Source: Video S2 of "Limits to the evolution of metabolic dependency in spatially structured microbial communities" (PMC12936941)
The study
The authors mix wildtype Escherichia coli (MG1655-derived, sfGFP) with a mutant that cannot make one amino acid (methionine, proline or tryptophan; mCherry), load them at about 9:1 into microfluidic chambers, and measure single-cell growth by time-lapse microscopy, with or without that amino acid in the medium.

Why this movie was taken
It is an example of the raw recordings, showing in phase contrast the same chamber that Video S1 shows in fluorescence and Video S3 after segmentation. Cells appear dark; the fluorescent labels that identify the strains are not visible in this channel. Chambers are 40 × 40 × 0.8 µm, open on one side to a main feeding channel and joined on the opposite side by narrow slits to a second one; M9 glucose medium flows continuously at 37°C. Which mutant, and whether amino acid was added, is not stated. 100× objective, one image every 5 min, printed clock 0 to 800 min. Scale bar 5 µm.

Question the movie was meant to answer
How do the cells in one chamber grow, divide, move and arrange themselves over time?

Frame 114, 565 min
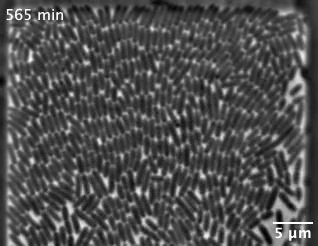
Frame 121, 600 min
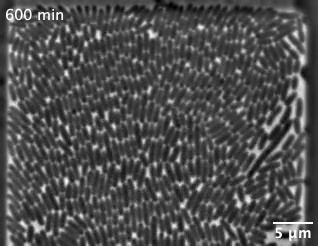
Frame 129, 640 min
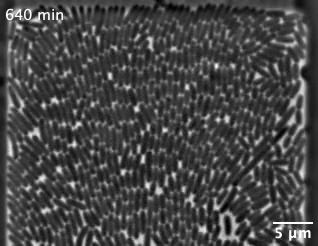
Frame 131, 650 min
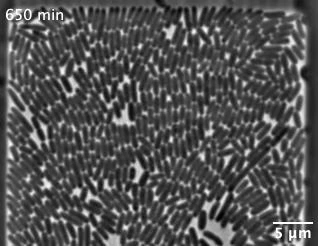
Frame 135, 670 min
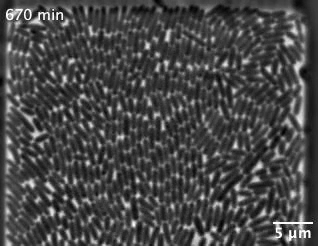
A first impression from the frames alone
A filament of about 11 µm regains division, first near both ends, then inside, without leaving the crowd. Seen: the rod grows from about 6 µm (565 min) to 9 µm (600 min) and 11 µm (625 min). Breaks then appear near the exit-side tip (630 min) and near the wall-side end (635 min). The middle piece splits by 655 min, the wall-side piece by 660 min and the last two long pieces by 685–690 min, leaving rods near normal length. Known: E. coli filaments released from a division block can divide at potential division sites and give daughters of near-normal size. Inference: a temporary block on division, with growth intact, was lifted around 625 min. The earlier notes report that Video S1 gives this cell the wildtype label, which argues against amino acid starvation. The ends-first order inside a packed, unperturbed colony is a rarely followed case, and the trigger is unknown.

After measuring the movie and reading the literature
An overgrown bacterium splits late into four
In one packed chamber, a single wildtype-labelled E. coli kept growing at close to normal speed without dividing until it was about 12 µm long, then was cut into four pieces of 3.2-4 µm within about 25 minutes, with the two outer cuts seen before the middle one.

What could not be tested comes first. There is no membrane, FtsZ, nucleoid or SOS marker, and only one recovering filament, in one chamber. Cause and mechanism are therefore open.

The event itself is real. Near the right wall one rod grows without a lasting break from about 3.2 µm at 495 min to about 11.75 µm at 625 min. It is seen in phase and GFP and, with contacts, in the segmentation, which align without offset. It carries the wildtype label. From 565 to 620 min it elongates at 0.70 per hour (0.66-0.78), like the paper's wildtype mean without amino acid. From 495 to 565 min the rate is lower, 0.52, and depends on the edge threshold, but lies within the wildtype spread.

Gaps then open at 0.73 of the length (625 min), 0.22 (630-635) and 0.47 (650, with a weak earlier sign at 635). All three also dim the GFP, by 19-39 percent. The four pieces measure about 3.2-4.0 µm, the upper end of what cleanly segmented cells reach (99.9th percentile 4.0-4.3 µm). The stated lengths and first break times hold to about one frame. The last splits fall somewhere in 665-690 min and I could not confirm their exact time.

An unseparated chain is the main rival. Mid-length GFP dips appear at 550-575 and 595-600 min, some as deep as at a true cut, and weak phase peaks come and go. Where tested, the dips match dark gaps between the neighbours, and none leaves a lasting phase gap. I rate this rival at 0.1.

A temporary failure of division with growth intact is the best reading (0.8); auxotroph starvation is not. Release near 625 min is inferred. 'Ends first, then inside' is modest: three roughly quarter-spaced sites within 25 minutes are two missed rounds done together, and the later splits are the next generation.

The source paper does not report it in the passages, Figures 1-3, graphical abstract, supplement text or Figures S1-S2 examined. The nearest opened paper, PMC9233674, reports the same positions, pole-ward first divisions and overlapping rounds in uropathogenic filaments. What remains new is one example in a crowded K-12 chamber. A second filament here leaves without visible division, so 1 of 2 examined recovers in view.

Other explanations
1. Chain of finished but unseparated cells (0.1). For: mid-length GFP dips of 13-23% at 550-575 and again 18-22% at 595-600 min, overlapping the depth of true cuts (19-39%), and transient phase peaks. Against: at 550-575 and 595 min the dip sits where the flanking neighbours have dark gaps (flank 45-69 against about 85-130), it does not deepen, and no phase gap persists there. 600 min was not tested against the flanks. Narrow septa cannot be excluded without a stain.
2. Mistracking or overlapping rods (0.03 to 655 min; higher for the last splits). Against: the GFP-bright neighbour lineage stays separable from the dim filament.
3. Auxotroph starvation (<0.02): wrong label, near-wildtype growth.
4. Crowding or wall contact blocking division (about 0.05): untested. Neighbours in the same crowd divide, and the second filament arose away from side walls.
5. SOS versus chance shortage of division proteins: both are forms of the preferred explanation and cannot be told apart here.

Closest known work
Nearest: PMC9233674 (opened, passages). Uropathogenic E. coli filaments reverting to rods: rings prefer about 1/4, 1/2, 3/4; about 75% of first divisions away from midcell, mainly toward the poles; overlapping divisions common; intervals about 15-21 min; about 20% of filaments pinch second-generation rings first. Same: positions, outer-before-middle order, timing scale. Differs: infection-induced, mostly longer, on agarose pads. Left as new: only one example in an unperturbed-looking K-12 crowd.
PMC6133276 (opened, passages): CRISPRi ftsZ filaments resume division in microfluidic traps, daughters approach normal size; engineered block.
PMC5367290 (opened, passages): probabilistic division failure and moderate filamentation in MG1655; recovery order not the subject.
PMC6959608 (opened, passages): DNA break repair delays completion of division with negligible growth effect; a possible trigger only.
PMC9839882 (abstract only): antibiotic-induced filaments with asymmetric division.
From memory, not found or opened: Wehrens 2018; Cayron and Lesterlin.

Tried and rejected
Early midcell constriction at 550-575 min: core and flank GFP profiles point to gaps between neighbours. Automated census: a high threshold loses the filament, lower ones find it in 2-3 frames only, so used for size range alone. Trace before 495 min: not secure. Timing of the last splits: re-examined in three channels and still not settled. 'Ends first, then inside' up to 690 min re-read as two overlapping rounds plus the next ordinary generation.

